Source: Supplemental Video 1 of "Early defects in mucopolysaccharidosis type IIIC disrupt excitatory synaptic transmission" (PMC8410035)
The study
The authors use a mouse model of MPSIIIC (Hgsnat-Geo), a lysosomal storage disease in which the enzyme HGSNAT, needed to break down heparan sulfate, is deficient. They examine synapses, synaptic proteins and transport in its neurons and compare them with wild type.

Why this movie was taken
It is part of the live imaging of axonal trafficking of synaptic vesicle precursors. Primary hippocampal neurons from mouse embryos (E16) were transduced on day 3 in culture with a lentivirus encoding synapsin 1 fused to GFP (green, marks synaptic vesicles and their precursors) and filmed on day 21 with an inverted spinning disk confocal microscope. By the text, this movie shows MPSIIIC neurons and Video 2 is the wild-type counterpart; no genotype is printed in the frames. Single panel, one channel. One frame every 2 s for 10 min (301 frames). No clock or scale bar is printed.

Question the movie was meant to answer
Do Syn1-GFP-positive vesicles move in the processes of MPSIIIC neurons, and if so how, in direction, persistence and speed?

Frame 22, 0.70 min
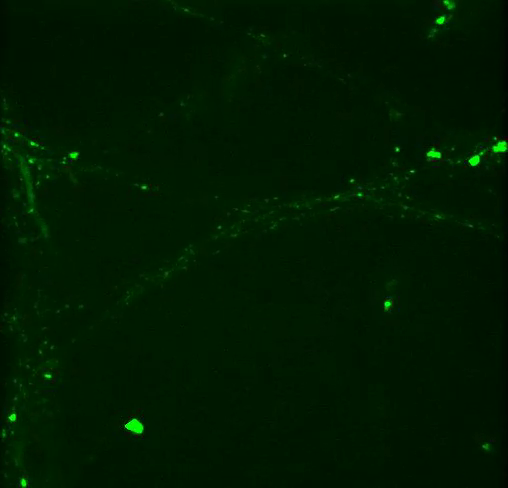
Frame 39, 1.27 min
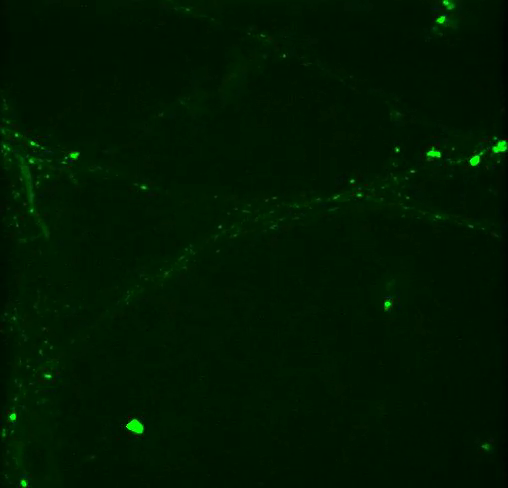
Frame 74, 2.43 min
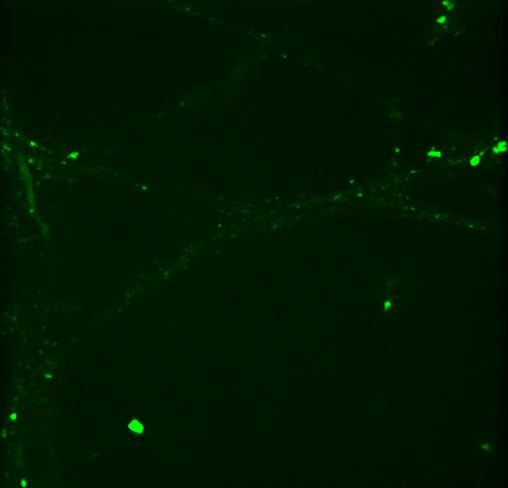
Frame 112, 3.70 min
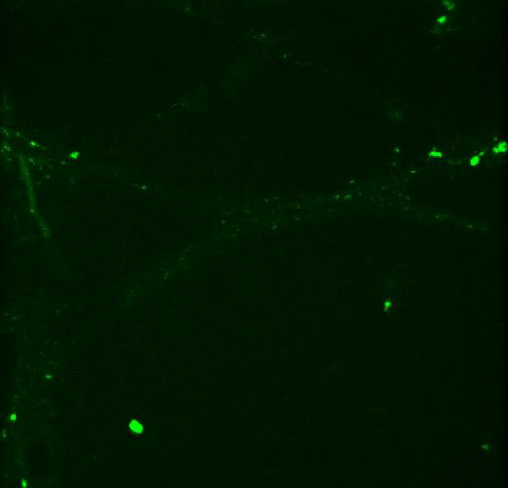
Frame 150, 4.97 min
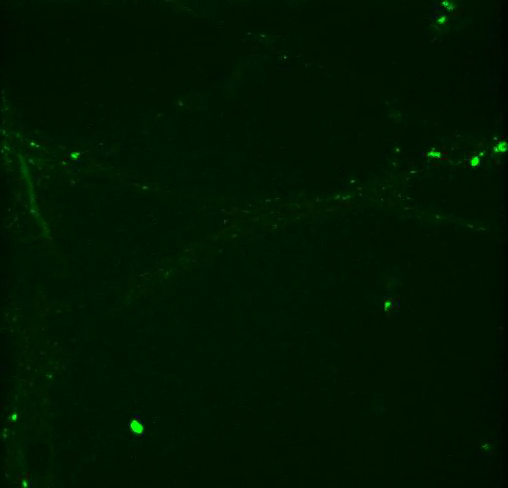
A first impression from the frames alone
A bright, parked cluster moves off within seconds of a dim packet reaching it. Seen: the fork cluster holds its site for about 3 min. A dim Syn1-GFP packet comes in along the lower branch and touches it at about 3.13 min. By 3.27 min most of the cluster's signal has slid inward toward its neighbour, leaving a dim remnant; at 3.13 min the original site is bright, and at 3.40 min it is nearly empty with two spots further along. The move finishes before the video refresh at 3.30 min and nearby puncta hold still. Established: boutons share vesicles and packets can split and merge. Inference: the arriving packet may have brought active motors or tipped a tethered pool into motion. Chance timing or overlap of two axons in the bundle is equally open. It is one event.

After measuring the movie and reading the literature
Moving vesicle packet meets and shifts parked cluster
Once in one movie, a small moving packet of synaptic-vesicle material reached a brighter cluster that had sat still for three minutes, and within seconds most of that cluster slid about 2 micrometres onward in the same direction; whether the arrival caused the move is untested, and packets picking up vesicles on their way is already known.

Synapsin-labelled material in mature axons sits in parked clusters and also travels between them in small packets. The first reader saw a parked cluster leave just as a packet reached it. That sequence is real, but it happened once, and a causal link is not supported by the test available.

A kymograph along the lower branch shows a packet that had rested at x~414 from frame 58 start inward at frame 84-85, pause for three frames, and come within about 5 px of the fork cluster in frame 95. The cluster had kept its place since frame 1. In frame 96 it begins to stretch inward, and by frames 98-99 it lies about 2 um further along. Between 80 and 88% of its signal has left the old site. The neighbour holds still and the shift precedes the codec refresh, so neither drift nor compression explains it. Part of the remnant is codec lag.

The motion continues the packet's line, in the same direction, so joining on one axon is the best reading (about 50%). Several measurements go against it. The moved cluster is no brighter than the resident alone, and the rise in local signal is not steady. The same packet passed two other residents that stayed, and this cluster moved again near frame 148 with no visible arrival. Loss followed 1 of 8 encounters here; at the random-time rate of 1.7% that would occur about 13% of the time by chance. Video 2 gave no convincing case in 70 encounters, and Videos 3 and 4 were not testable. Overlap of axons in the combined z-planes cannot be excluded. Motors and cause are untested.

The source paper, where read, does not describe such contacts. It does contain a label conflict: this movie's field is printed as WT in Fig. 10B and Video 2's as MPSIIIC, the reverse of the text. The event should not be attributed to disease until the authors clarify; the appearance favours wild type.

Staras and colleagues already concluded that transiting packets acquire vesicles from synapses in hippocampal axons, and transport vesicles are known to move together and to affect each other's pausing. What remains is one directly seen shift of most of a long-parked cluster: a new example of a known kind, of modest interest.

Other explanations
1. Chance timing, about 25%. For: the 13% figure above; departures here without arrivals (the packet itself at frame 84, this cluster at frame 148). Against: a tighter window gives less. With about 3 departures in 46 sites over about 285 frames, one within 2-3 frames of any of 8 encounters is expected about 0.5% of the time, or about 3% with only about 8 sites on this branch (rough inference; post hoc, ignores selection by eye).
2. Two overlapping axons, about 15%. For: five z-planes are combined, and at x=438 the packet ran about 2 px beside the resident. Against: continuity of path at x=360; it also needs chance timing.
3. Exchange: the packet stops or disperses at the site while the resident is displaced, about 8%. For: moved mass equals the resident alone. Against: the remnant (120-200) is smaller than the packet (mostly 300-400).
4. Drift, focus or codec artefact, about 2%: neighbours hold still and the move ends before the refresh.

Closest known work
Nearest: PMC2908741 (Staras 2010), opened, first part read. In hippocampal cultures with photoswitched synaptophysin, 'transiting packets can readily acquire vesicles from synapses or intersynaptic regions to form new mobile units'; packets can also skip terminals. Same: pick-up in hippocampal axons, and passing without effect. Left as new here: only that most of one long-parked cluster shifted, seen directly, once, in one colour.

PMC3103415 (Bury & Sabo 2011), opened, passages: transport vesicles move together more than chance, and an encounter raises the chance of pausing. Same: encounters alter motion. Differs: the change is pausing, in young axons.

PMC10527734 (review), opened, passages: transport as packets of several vesicles carrying synapsin 1.

PMC10657820, opened, keyword search only: nothing on merging found.

PMC7578807, not opened, abstract only: about 1 um bouts of actin-based transport after vesicles leave clusters.

Searches in checks returned no paper on arrival-triggered release of a parked cluster; the index is partial.

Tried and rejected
First kymograph path was 10-12 px off the axon; replaced in a check. Departure detection flagged 5 sites here: a jittering spot that stays (219,227), a change in a large bright body (128,426, judged from its position, not viewed again), the packet's own departure, and this cluster's two moves. In Video 2 it gave 8 flags; five were viewed in a check and were small wandering or wiggling spots or little changed. Encounter test: 1 of 8 here, not significant against its own null; 5 of 70 in Video 2, nominally above null but not parked clusters leaving; 12 of 116 in Video 3 against 7.5%; Video 4 not tallied, because with 1,125 linked 'encounters' and an 11% null it mixes movers and bleaching. Mass balance: inconclusive. Earlier pick-up by the same packet at x=438: no lasting loss there.

